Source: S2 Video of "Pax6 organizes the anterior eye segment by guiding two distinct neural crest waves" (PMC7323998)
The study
The authors image living zebrafish embryos to ask how cranial neural crest (NC) cells contribute to the developing eye, and whether the transcription factors Pax6a and Pax6b are involved. In the paper, proximal means the back side of the optic cup and distal means the front, lens side.

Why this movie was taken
It is part of the basic description of NC cell behaviour near the eye, in a transgenic embryo with no mutation or treatment mentioned. Tg(sox10:mem-tdEosFP) puts the fluorescent protein EosFP (green) on the membranes of cells in which sox10 regulatory sequences are, or recently were, active; this marks NC cells. Grey is the transmitted-light image. Single-panel confocal time-lapse, with hours post-fertilisation (hpf) printed top left, from 15.0 to about 24.2 hpf; roughly 2 min per distinct frame, estimated from the clock. Playback pauses at 18 hpf. Arrows and text are the authors' annotations. No scale bar is visible in the frames supplied, and the caption does not state orientation.

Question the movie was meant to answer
How do sox10-labelled NC cells move and behave around the developing eye over this period?

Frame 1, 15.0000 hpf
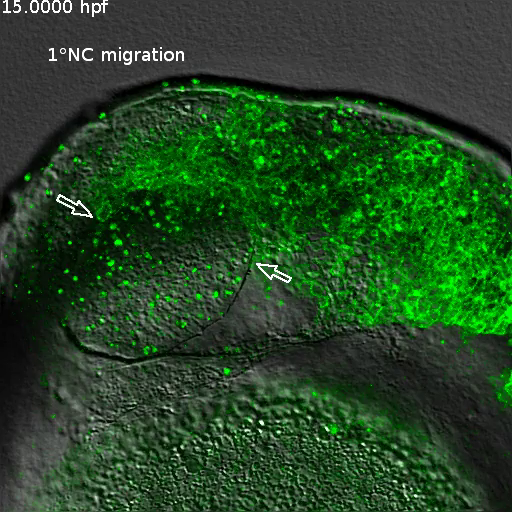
Cranial neural crest (NC) cells have spread from the dorsal neural tube and face the young eye along two fronts. We appear to be looking at the side of the head, probably with the snout at left and the yolk below; the granular oval above the yolk is the optic primordium, an outgrowth of the forebrain turning from vesicle into cup. In vertebrates generally, NC cells lose their epithelial attachments, crawl through the matrix between brain and surface ectoderm, and supply jaw cartilage, pigment cells and the mesenchyme around the eye, including tissue of its front segment. Membrane EosFP outlines these cells, but it is a stable protein, so it records past as well as present sox10 activity.

At 15 hpf, the labelled cells already form a sheet over the brain above the eye and a denser mesh behind it, where packed outlines suggest a crowded population. The authors' arrows mark the leading cells at the eye's anterodorsal and posterior margins, which they call primary NC migration. The eye itself carries only scattered round puncta without cell outlines, possibly debris or vesicles, so NC cells have not obviously covered it. The movie will test which routes they take around the eye, and whether they settle or keep moving.

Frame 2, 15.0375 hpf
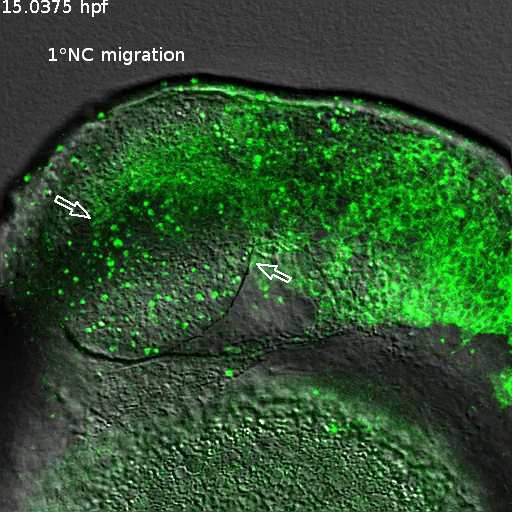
The NC population holds its arrangement over these two minutes or so: the sheet above the eye and the crowded mesh behind it have not advanced measurably, and the leading cells are still at the anterodorsal and posterior margins of the eye. That is expected if these cells crawl at around a micron a minute or less, as NC cells often do in other settings, because such an interval allows only a fraction of a cell length.

Within the posterior mesh, individual membrane outlines do not match exactly between the two moments. The cells could be extending and retracting protrusions while staying packed together, but a slight change in focus or image sharpness would look similar, and the brighter mesh near the eye does not by itself show new sox10 activity. Most puncta over the eye keep their places, which is compatible with debris or vesicles but too brief a test to exclude slow-moving cells.

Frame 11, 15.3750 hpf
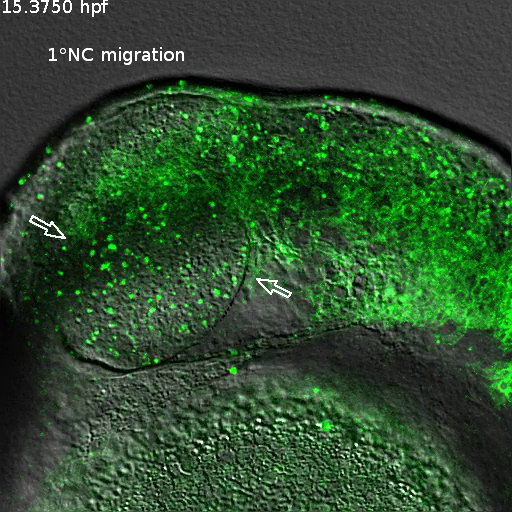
Both NC streams are advancing around the eye. The anterior front moves toward the snout and down past the eye's dorsal rim, and the posterior front descends along its back margin. The authors' arrows follow these leading edges. The head outline and the eye also shift slightly forward and downward, through growth or drift, so only part of the anterior advance is clearly migration.

Behind the eye, the NC cells nearest the optic margin look looser, with elongated outlines and unlabelled gaps, whereas the mesh farther back stays crowded. Such spreading would fit cells pulling out of a packed group and crawling through open matrix; contact inhibition of locomotion and chemoattraction drive NC dispersal in other settings, but neither is tested here. The dorsal mesh above them gradually thins, probably as cells move ventrally, though a changing focal plane could contribute.

Most puncta over the eye appear to travel with it, which favours debris or vesicles over migrating cells.

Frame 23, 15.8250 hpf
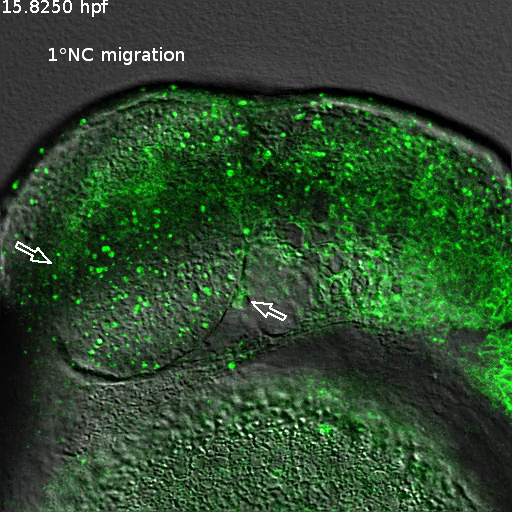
The posterior NC stream is now following the back of the eye as a guided path. Its leading cells have extended a thin, labelled strand down the posterior optic margin, ending in a brighter tip where the authors' arrow points. The tip descends in a burst, mostly between about 15.5 and 15.7 hpf, and well beyond the eye's own slight shift, so this is real migration; it then pauses while the tip thickens. The crowded mesh behind barely gains on the eye, so a few cells lead. Matrix on the optic surface probably gives them traction, though the frames cannot show this.

Between strand and mesh, labelled outlines surround smooth, rounded unlabelled areas. The larger ones could be other head mesenchyme or cell-free matrix; smaller ones may simply be NC cell interiors, since EosFP marks only membranes, so my earlier "gaps" need not be empty space.

The anterior arrow also moves downward and toward the snout, but the labelled edge there is hazy and drift explains part of it. The dorsal mesh behind the eye keeps thinning, consistent with cells leaving ventrally or moving out of focus.

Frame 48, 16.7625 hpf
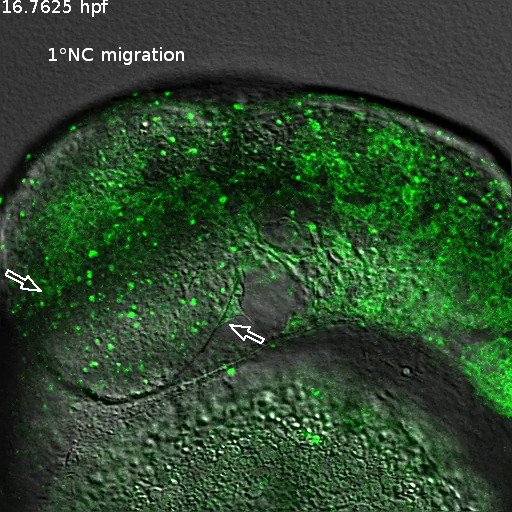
The posterior NC cells are now arranging themselves around a smooth, unlabelled region behind the eye. Labelled outlines stretch into a cord across its upper side, linking the eye's posterodorsal margin with the crowded mesh. The mesh's front closes in from behind, and a labelled patch appears below. The region's border becomes distinct, yet its interior shows none of the cell outlines visible in the eye and mesh beside it, so it is probably a matrix- or fluid-filled space that NC cells are lining. Head mesoderm, which NC cells wrap in the pharyngeal arches, is less likely but not excluded. A second rounded area above the cord could be part of the same space, or a placode or ganglion.

The leading strand stays on the optic margin, its tip now a wedge of outlined membranes between the eye and that region. After pausing until about 16.1 hpf, the tip travels down and forward about twice as far as the eye margin, so it still gains along the eye, though more slowly than in the earlier burst. Most of the anterior front's shift may be carriage by the eye.

The dorsal mesh behind the eye, which I described as steadily thinning, now shows clearer, branched outlines, so focus rather than cell departure may explain much of that change.

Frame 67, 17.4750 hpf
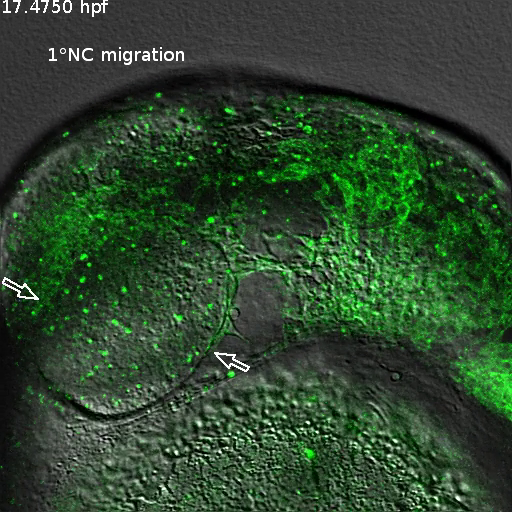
The NC strand has taken another step down the back of the eye and become a more continuous cord. Its tip scarcely moves until about 17.0 hpf, then descends past the earlier wedge and ends up gaining modestly on the eye, which carries part of this travel. The wedge stays behind as a spiky process reaching out over the smooth, unlabelled region, so the cells probably advance by extending and following one another along the optic margin, pausing between steps.

The crowded population behind also presses forward, and the smooth region narrows a little as its upper cord becomes flatter. If it is a matrix- or fluid-filled space, NC cells may be spreading over its sides or closing it; tilt or focus could also explain so small a change.

The smooth rounded area above the cord breaks into spaces between branched, labelled cells, weakening my placode or ganglion guess. Elongated outlines now bridge the dorsal and lower meshes, consistent with ventral streaming, though sharper focus may contribute. The anterior front still moves little beyond the eye's drift.

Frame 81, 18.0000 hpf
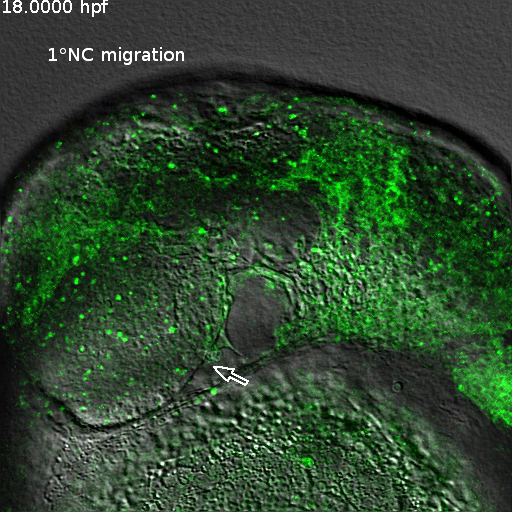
The NC cells behind the eye are now lining the smooth, unlabelled region more completely. Layered, elongated outlines curve over its top and down its posterior side, while the optic strand runs along its front, leaving a smooth oval core open mainly below. The core still shows no cell outlines although the cells at its border are sharp, so NC cells are probably spreading along the walls of a matrix- or fluid-filled space. NC wrapping of mesoderm, as in the pharyngeal arches, remains a weaker alternative. The core has regained its width, so the earlier narrowing was probably a tilt or focus effect.

Most of the strand tip's descent matches the eye's own movement, leaving only a small gain. It ends in a little cluster of outlines near the cleft between eye and yolk, and the spiky process behind it persists.

Dorsally, labelled cells form vertical strands beside another smooth, unlabelled domain whose rounded border has sharpened. This suggests the NC streams ventrally around it, but focus changes too. The anterior front has neared the field's edge, where its arrow disappears, so its progress there cannot be judged.

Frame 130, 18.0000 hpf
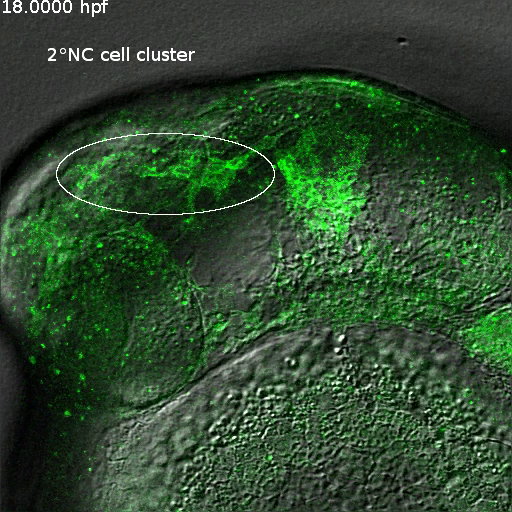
A second NC population is present above the eye, which the authors circle as the "2°NC cell cluster". The clock stays at 18 hpf while one view dissolves into another. The head's outline and tilt change with it, and the eye, a long oval before, is now a rounder cup. The new view is therefore at a different depth or orientation, and possibly from another embryo, so the differences are not migration, and the cells lining the space behind the eye cannot be followed across the change.

In this view, branched, interconnected membrane outlines form a band over the brain, dorsal to the eye, with gaps between groups of cells and a fine process reaching ventrally. Behind it, a dense wedge of labelled cells tapers toward the yolk, separated from the eye by a smooth, unlabelled area. The cluster's cells look protrusive and in contact with one another, as NC cells often are before dispersing, and they may form a later wave following the primary streams, but one moment cannot show whether they are moving.

Labelled cells also lie along the back of the optic cup and between cup and yolk, where the primary stream was heading. In other zebrafish embryos NC cells surround the posterior and ventral cup as it forms (PMC7044464).

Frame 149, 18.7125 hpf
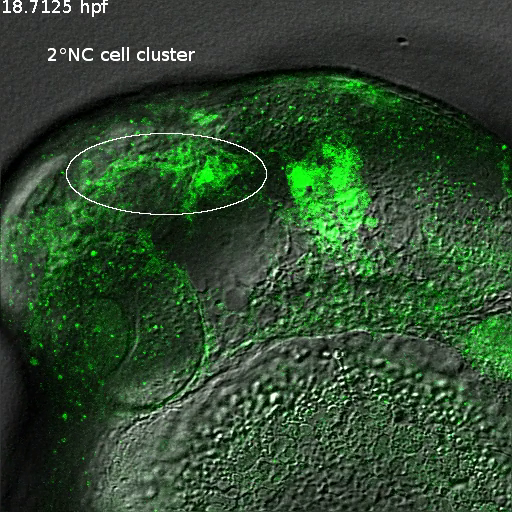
The secondary NC cluster above the eye is drawing together rather than dispersing. Its posterior cells start as a loose branched network with an arm reaching back toward the dense wedge. From about 18.2 hpf they gather into a bright, stellate knot, and that arm has largely withdrawn by about 18.5 hpf. A finer process still points ventrally, so the cells remain protrusive. Local cell contacts probably pull the group together, as in other NC clusters, though cells rising into focus would also concentrate the label. The cluster has not clearly advanced over the eye, which tempers my suggestion that it was about to disperse.

The wedge behind it also condenses: a rounded, bright mass forms at its anterodorsal corner, and labelled cells extend somewhat farther ventrally. Denser membranes, reporter build-up or depth could each explain the brightening. A separate labelled patch appears dorsal to the cluster near 18.6 hpf, origin unclear.

Within the eye, a smooth disc bounded by a curved line becomes distinct, probably the forming lens against the retina.

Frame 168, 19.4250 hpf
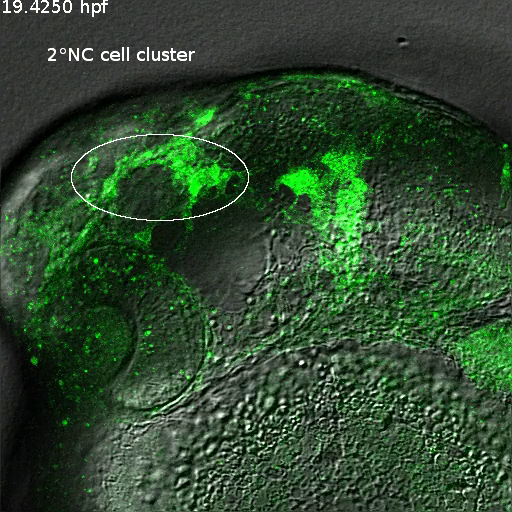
The secondary NC cluster is now extending as a connected chain toward the eye, so my reading of it as only drawing together was too narrow. Its posterior knot stays compact, but from about 18.9 hpf the loose anterior network consolidates into an arch over a rounded, unlabelled area. By 19.4 hpf its anterior limb slopes toward the eye's anterodorsal margin. The knot keeps a thin process pointing ventrally, and from about 18.9 hpf a labelled patch brightens below it at the eye's dorsal edge; by about 19.35 hpf a faint link joins the two along the rounded area's lower border. These cells probably crawl while holding contacts, skirting tissue they cannot enter, although cells rising into focus could also fill in the arch. The dorsal patch lengthens and nearly joins the cluster.

The wedge behind changes too: its anterodorsal lobe tapers forward, an unlabelled gap opens beneath it, and the rest becomes a narrower column reaching farther ventrally. A stubby ventral process from the lobe, clearest near 19.1–19.2 hpf, thins afterward, suggesting active probing.

The disc and the crescent around it are sharper, supporting lens and retina.

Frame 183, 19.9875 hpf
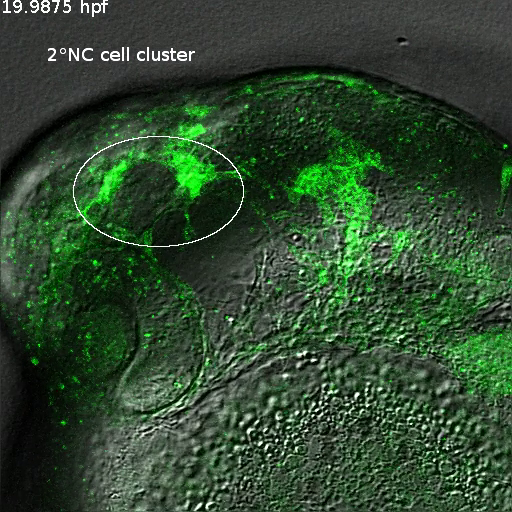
The secondary NC cluster now bridges from its knot to the eye, while its arch thins between two protrusive groups around the unlabelled, rounded tissue. The crown thins from about 19.8 hpf, and the anterior limb becomes a compact streak whose lower end moves down toward the eye's anterodorsal margin. The posterior knot barely moves, but from about 19.6 hpf a fine arc runs from it along the rounded tissue's lower border to the labelled patch at the eye's dorsal edge. Its stubby ventral extension draws out by about 19.7 hpf into a second thin strand, hanging free over the smooth region, and a fine spike then grows backward. Cells probably lead along the tissue's edges while the rest stay anchored by contacts; a changing focal plane could also thin the crown, so the chain may not have broken.

The authors' ellipse now reaches closer to the eye, matching this descent. The dorsal patch touches the cluster, then resolves into separate clumps.

In the wedge behind, the anterior lobe loosens and merges with the column, closing much of the gap between them, so that gap was temporary. Spiky dorsal processes and a faint patch behind the column suggest that its cells are rearranging, with little clear ventral gain.

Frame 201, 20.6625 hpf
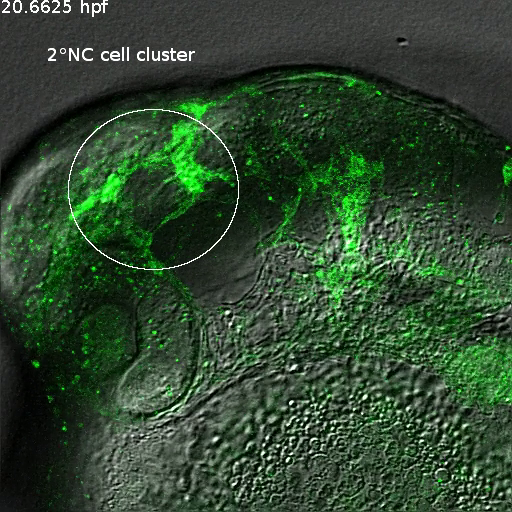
The secondary NC cluster is consolidating its link to the eye. The knot's free-hanging strand lengthens across the smooth, unlabelled region until about 20.2 hpf and parts from the knot near 20.3 hpf. Its lower end, by then joined to the labelled patch at the eye's edge, hooks forward and shortens into that patch by 20.6 hpf, as a stretched protrusion might recoil. Meanwhile the fine arc already running along the rounded tissue's border thickens and straightens, so by 20.6 hpf a nearly continuous strand joins the knot to the eye's dorsal margin. Cells probably pull themselves along that interface while staying in contact with those behind; the authors' enlarged outline takes in this route.

Dorsally, the formerly separate clumps join the knot as one column, perhaps feeding it from above. The arch's crown is bridged again from about 20.2 hpf, so the two groups had not truly separated. The anterior limb lengthens toward the snout, and the knot's backward spike persists.

Behind, the wedge's anterior lobe extends a process ventrally from 20.1 hpf. As it lengthens to the smooth tissue's edge, the lobe thins, suggesting that cells or membrane stream into it, although the final fading could include focus loss.

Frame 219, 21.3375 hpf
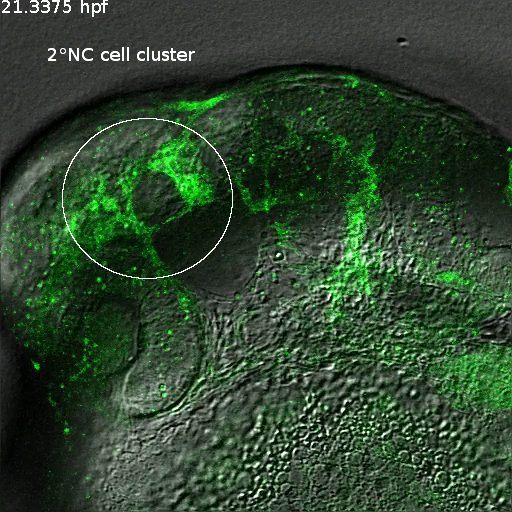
The secondary NC cluster now has cells, or long processes, running onto the eye's posterodorsal edge. The arm thickens between about 20.8 and 21.1 hpf and connects upward to the anterior limb, so I gave the knot too much credit for building it; the knot's strand joins as a side branch by 21.0 hpf, closing a labelled ring around the rounded tissue. By 21.3 hpf the arm is fainter, while a labelled clump lies at the optic cup's margin. Cells have probably moved down the arm along the interface, though focus loss could also dim it.

Meanwhile the anterior limb loosens from a streak into a mesh, consistent with cells spreading toward the eye. The knot instead compacts, loses its backward spike, and nearly separates from the dorsal cells, which stretch beneath the head surface. That weakens my idea of continuing supply from above.

Behind, the wedge's anterior process breaks into branched pieces and its column narrows, without clear ventral advance.

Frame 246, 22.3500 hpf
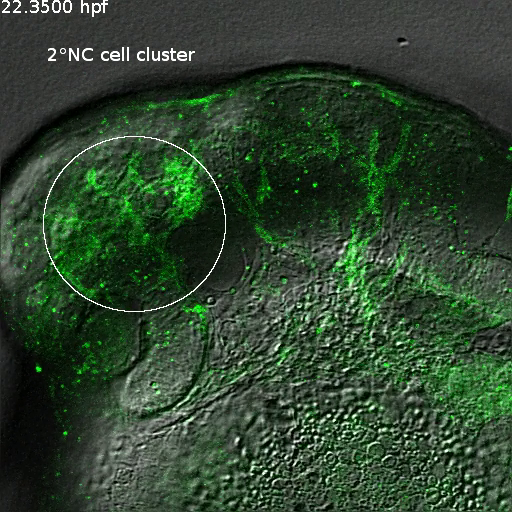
The secondary NC cluster is spreading from a ring of strands into a broad field over the eye's dorsal side. The anterior mesh expands from about 21.7 hpf, and the knot's ventral strand fades by about 22.0 hpf. The authors' ellipse shifts forward and down with the field. The cells are probably dispersing as contacts loosen, but the hazier label means focus loss could mimic part of this. Clumps and textured cells now lie across the formerly rounded area, which weakens my idea of tissue that NC cells cannot enter. The knot remains compact, so dispersal is uneven.

At the eye, the labelled clump becomes a bright, bent process hugging the cup's posterodorsal corner, apparently separate from the fading arm. It probably follows the optic surface rather than invading the retina.

Behind, the wedge's broken anterior process re-forms as a slender cord skirting the smooth tissue, while the column's dorsal end forks and an oblique strand reaches backward. The wedge population is therefore rearranging into separate strands.

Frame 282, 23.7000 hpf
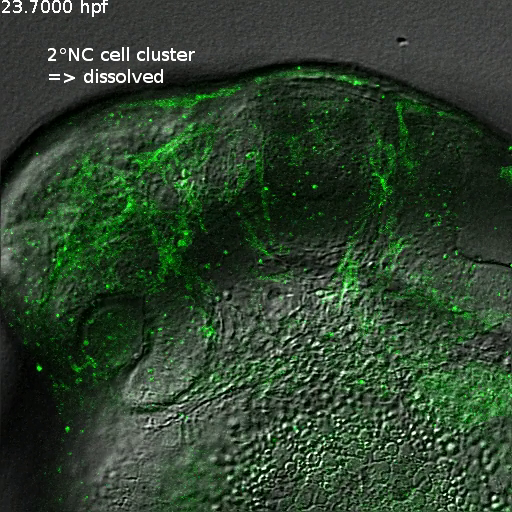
The secondary NC cluster has dispersed, and the compact knot that lagged behind has now opened too. By about 22.6 hpf the knot loosens and puts out short ventral processes, and at 22.65 hpf the authors call the cluster "dissolved". By 22.8 hpf it is an open network, and by 23.25 hpf its cells lie along long strands. Membrane outlines stay crisp as the knot opens, so focus loss alone is unlikely. The cells probably weaken their contacts and crawl apart, as NC cells do in other settings.

Labelled cells also approach the front of the eye: from about 22.4 hpf an elongated cell or process lies along the lens's dorsal border, then stretches and fades into the mesh by about 23.1 hpf.

Ventral strands reconnect the field to the clump on the cup's posterodorsal corner, so the clump's earlier isolation was probably temporary or optical. The clump itself moves a little down the posterior optic margin. Other cells stretch dorsally as an oblique streak that joins the label under the head surface by about 23.25 hpf, so dispersal is not solely eyeward.

Behind, the slender cord shortens into a rod near 22.8 hpf, then elongates again, while the wedge's column remains as thin, branching strands.

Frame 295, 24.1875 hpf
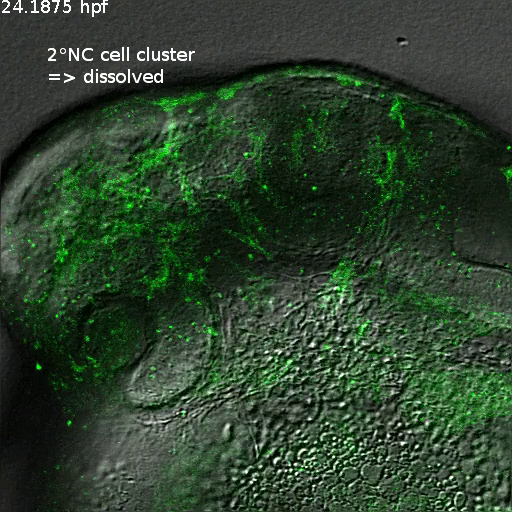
The dispersed secondary NC cells keep rearranging as a loose mesenchyme instead of regrouping, with some contacts forming as others loosen. Dorsally, the oblique streak steepens and by about 24.1 hpf forms a nearly vertical bridge to a triangular patch of label under the head surface. Toward the eye, the ventral strands fork: by about 23.95 hpf one branch reaches the cup's dorsal rim beside the lens while the other runs to its posterodorsal corner, and both then break into separate pieces by 24.2 hpf. The clump on the posterior margin stops descending and dims, while labelled puncta line up from it across the cup. These could be a thin protrusion or cell fragments on the optic surface, and do not show retinal invasion.

Behind, the wedge's column breaks into upper pieces and a compact ventral group, while its cord tilts more obliquely. Cells may be parting, but softer outlines suggest some focus loss.

Labelled texture gradually strengthens between cup and yolk, possibly primary NC cells entering focus. At 24.2 hpf, the secondary cells have reached the eye's dorsal and posterior borders without visibly settling.

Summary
Cranial neural crest (NC) cells reach the zebrafish eye as at least two populations that use different routes and timing. From 15 to 18 hpf, primary NC cells spread over the brain above the eye and down its back margin. Behind the eye, a labelled strand advances in steps along the optic surface: a burst near 15.5–15.7 hpf, a pause to about 16.1 hpf, then slower gains to 17.5 hpf and little more by 18 hpf. Following cells line a smooth, unlabelled region. Growth or drift carries part of this movement.

At 18 hpf the view changes in depth or orientation, and possibly to another embryo, revealing a secondary cluster above the eye. It condenses by 18.7 hpf, extends as a chain by 19.4 hpf, and first bridges to the eye's dorsal edge by a fine arc from about 19.6 hpf, which becomes an arm by 20.7 hpf. From about 21.7 hpf it spreads, and its compact knot opens by 22.8 hpf. By 24.2 hpf, loose cells border the eye dorsally and posteriorly. Cell contacts probably hold the cluster together before weakening, but this was not measured.

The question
NC cells move around the eye along its margins rather than simply covering it: first as primary streams in front and behind, then as a dorsal cluster that gathers, sends out strands and disperses. The movie answers this partly. Frames at 15.0–17.5 hpf show the posterior route well; the anterior front is hazy and leaves view. Frames at 18.7, 20.7 and 24.2 hpf show condensation, extension and dispersal clearly at the population level. Individual cells cannot be followed securely, depth is unresolved, and the change at 18 hpf hides how the populations relate. It shows neither final fates nor any role for Pax6.

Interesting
First, the secondary cluster forms a ring around rounded unlabelled tissue (clearest at 21.0 hpf), and the ring then breaks down. Before that, one of the knot's two ventral strands parts near 20.3 hpf and shortens toward its eye-side end, as if it had been under tension, while the strand on the tissue's border thickens. That border may guide cells. I am fairly sure of the ring and the parting, unsure of tension or guidance; three-dimensional tracking with labelled cadherin and matrix, and laser cutting of a strand, could test them.

Second, primary NC cells line a smooth, unlabelled region behind the eye (16.8–18.0 hpf). It lacks the cell outlines seen beside it, so it is probably a matrix- or fluid-filled space rather than mesoderm. The lining is moderately certain, the identity a guess; a mesoderm reporter, a matrix stain and optical sections would settle it.

Third, the dense wedge behind the secondary cluster is brightest near 19.2 hpf and then loses label steadily, to about a quarter by 23.7 hpf, while the field above the eye dims far less. The loss begins well before the cluster disperses, so one shared timing signal is not supported. Cells may leave the wedge or move out of depth. I have low confidence in either; photoconverting EosFP in the wedge and tracking full depth would show where its cells go.

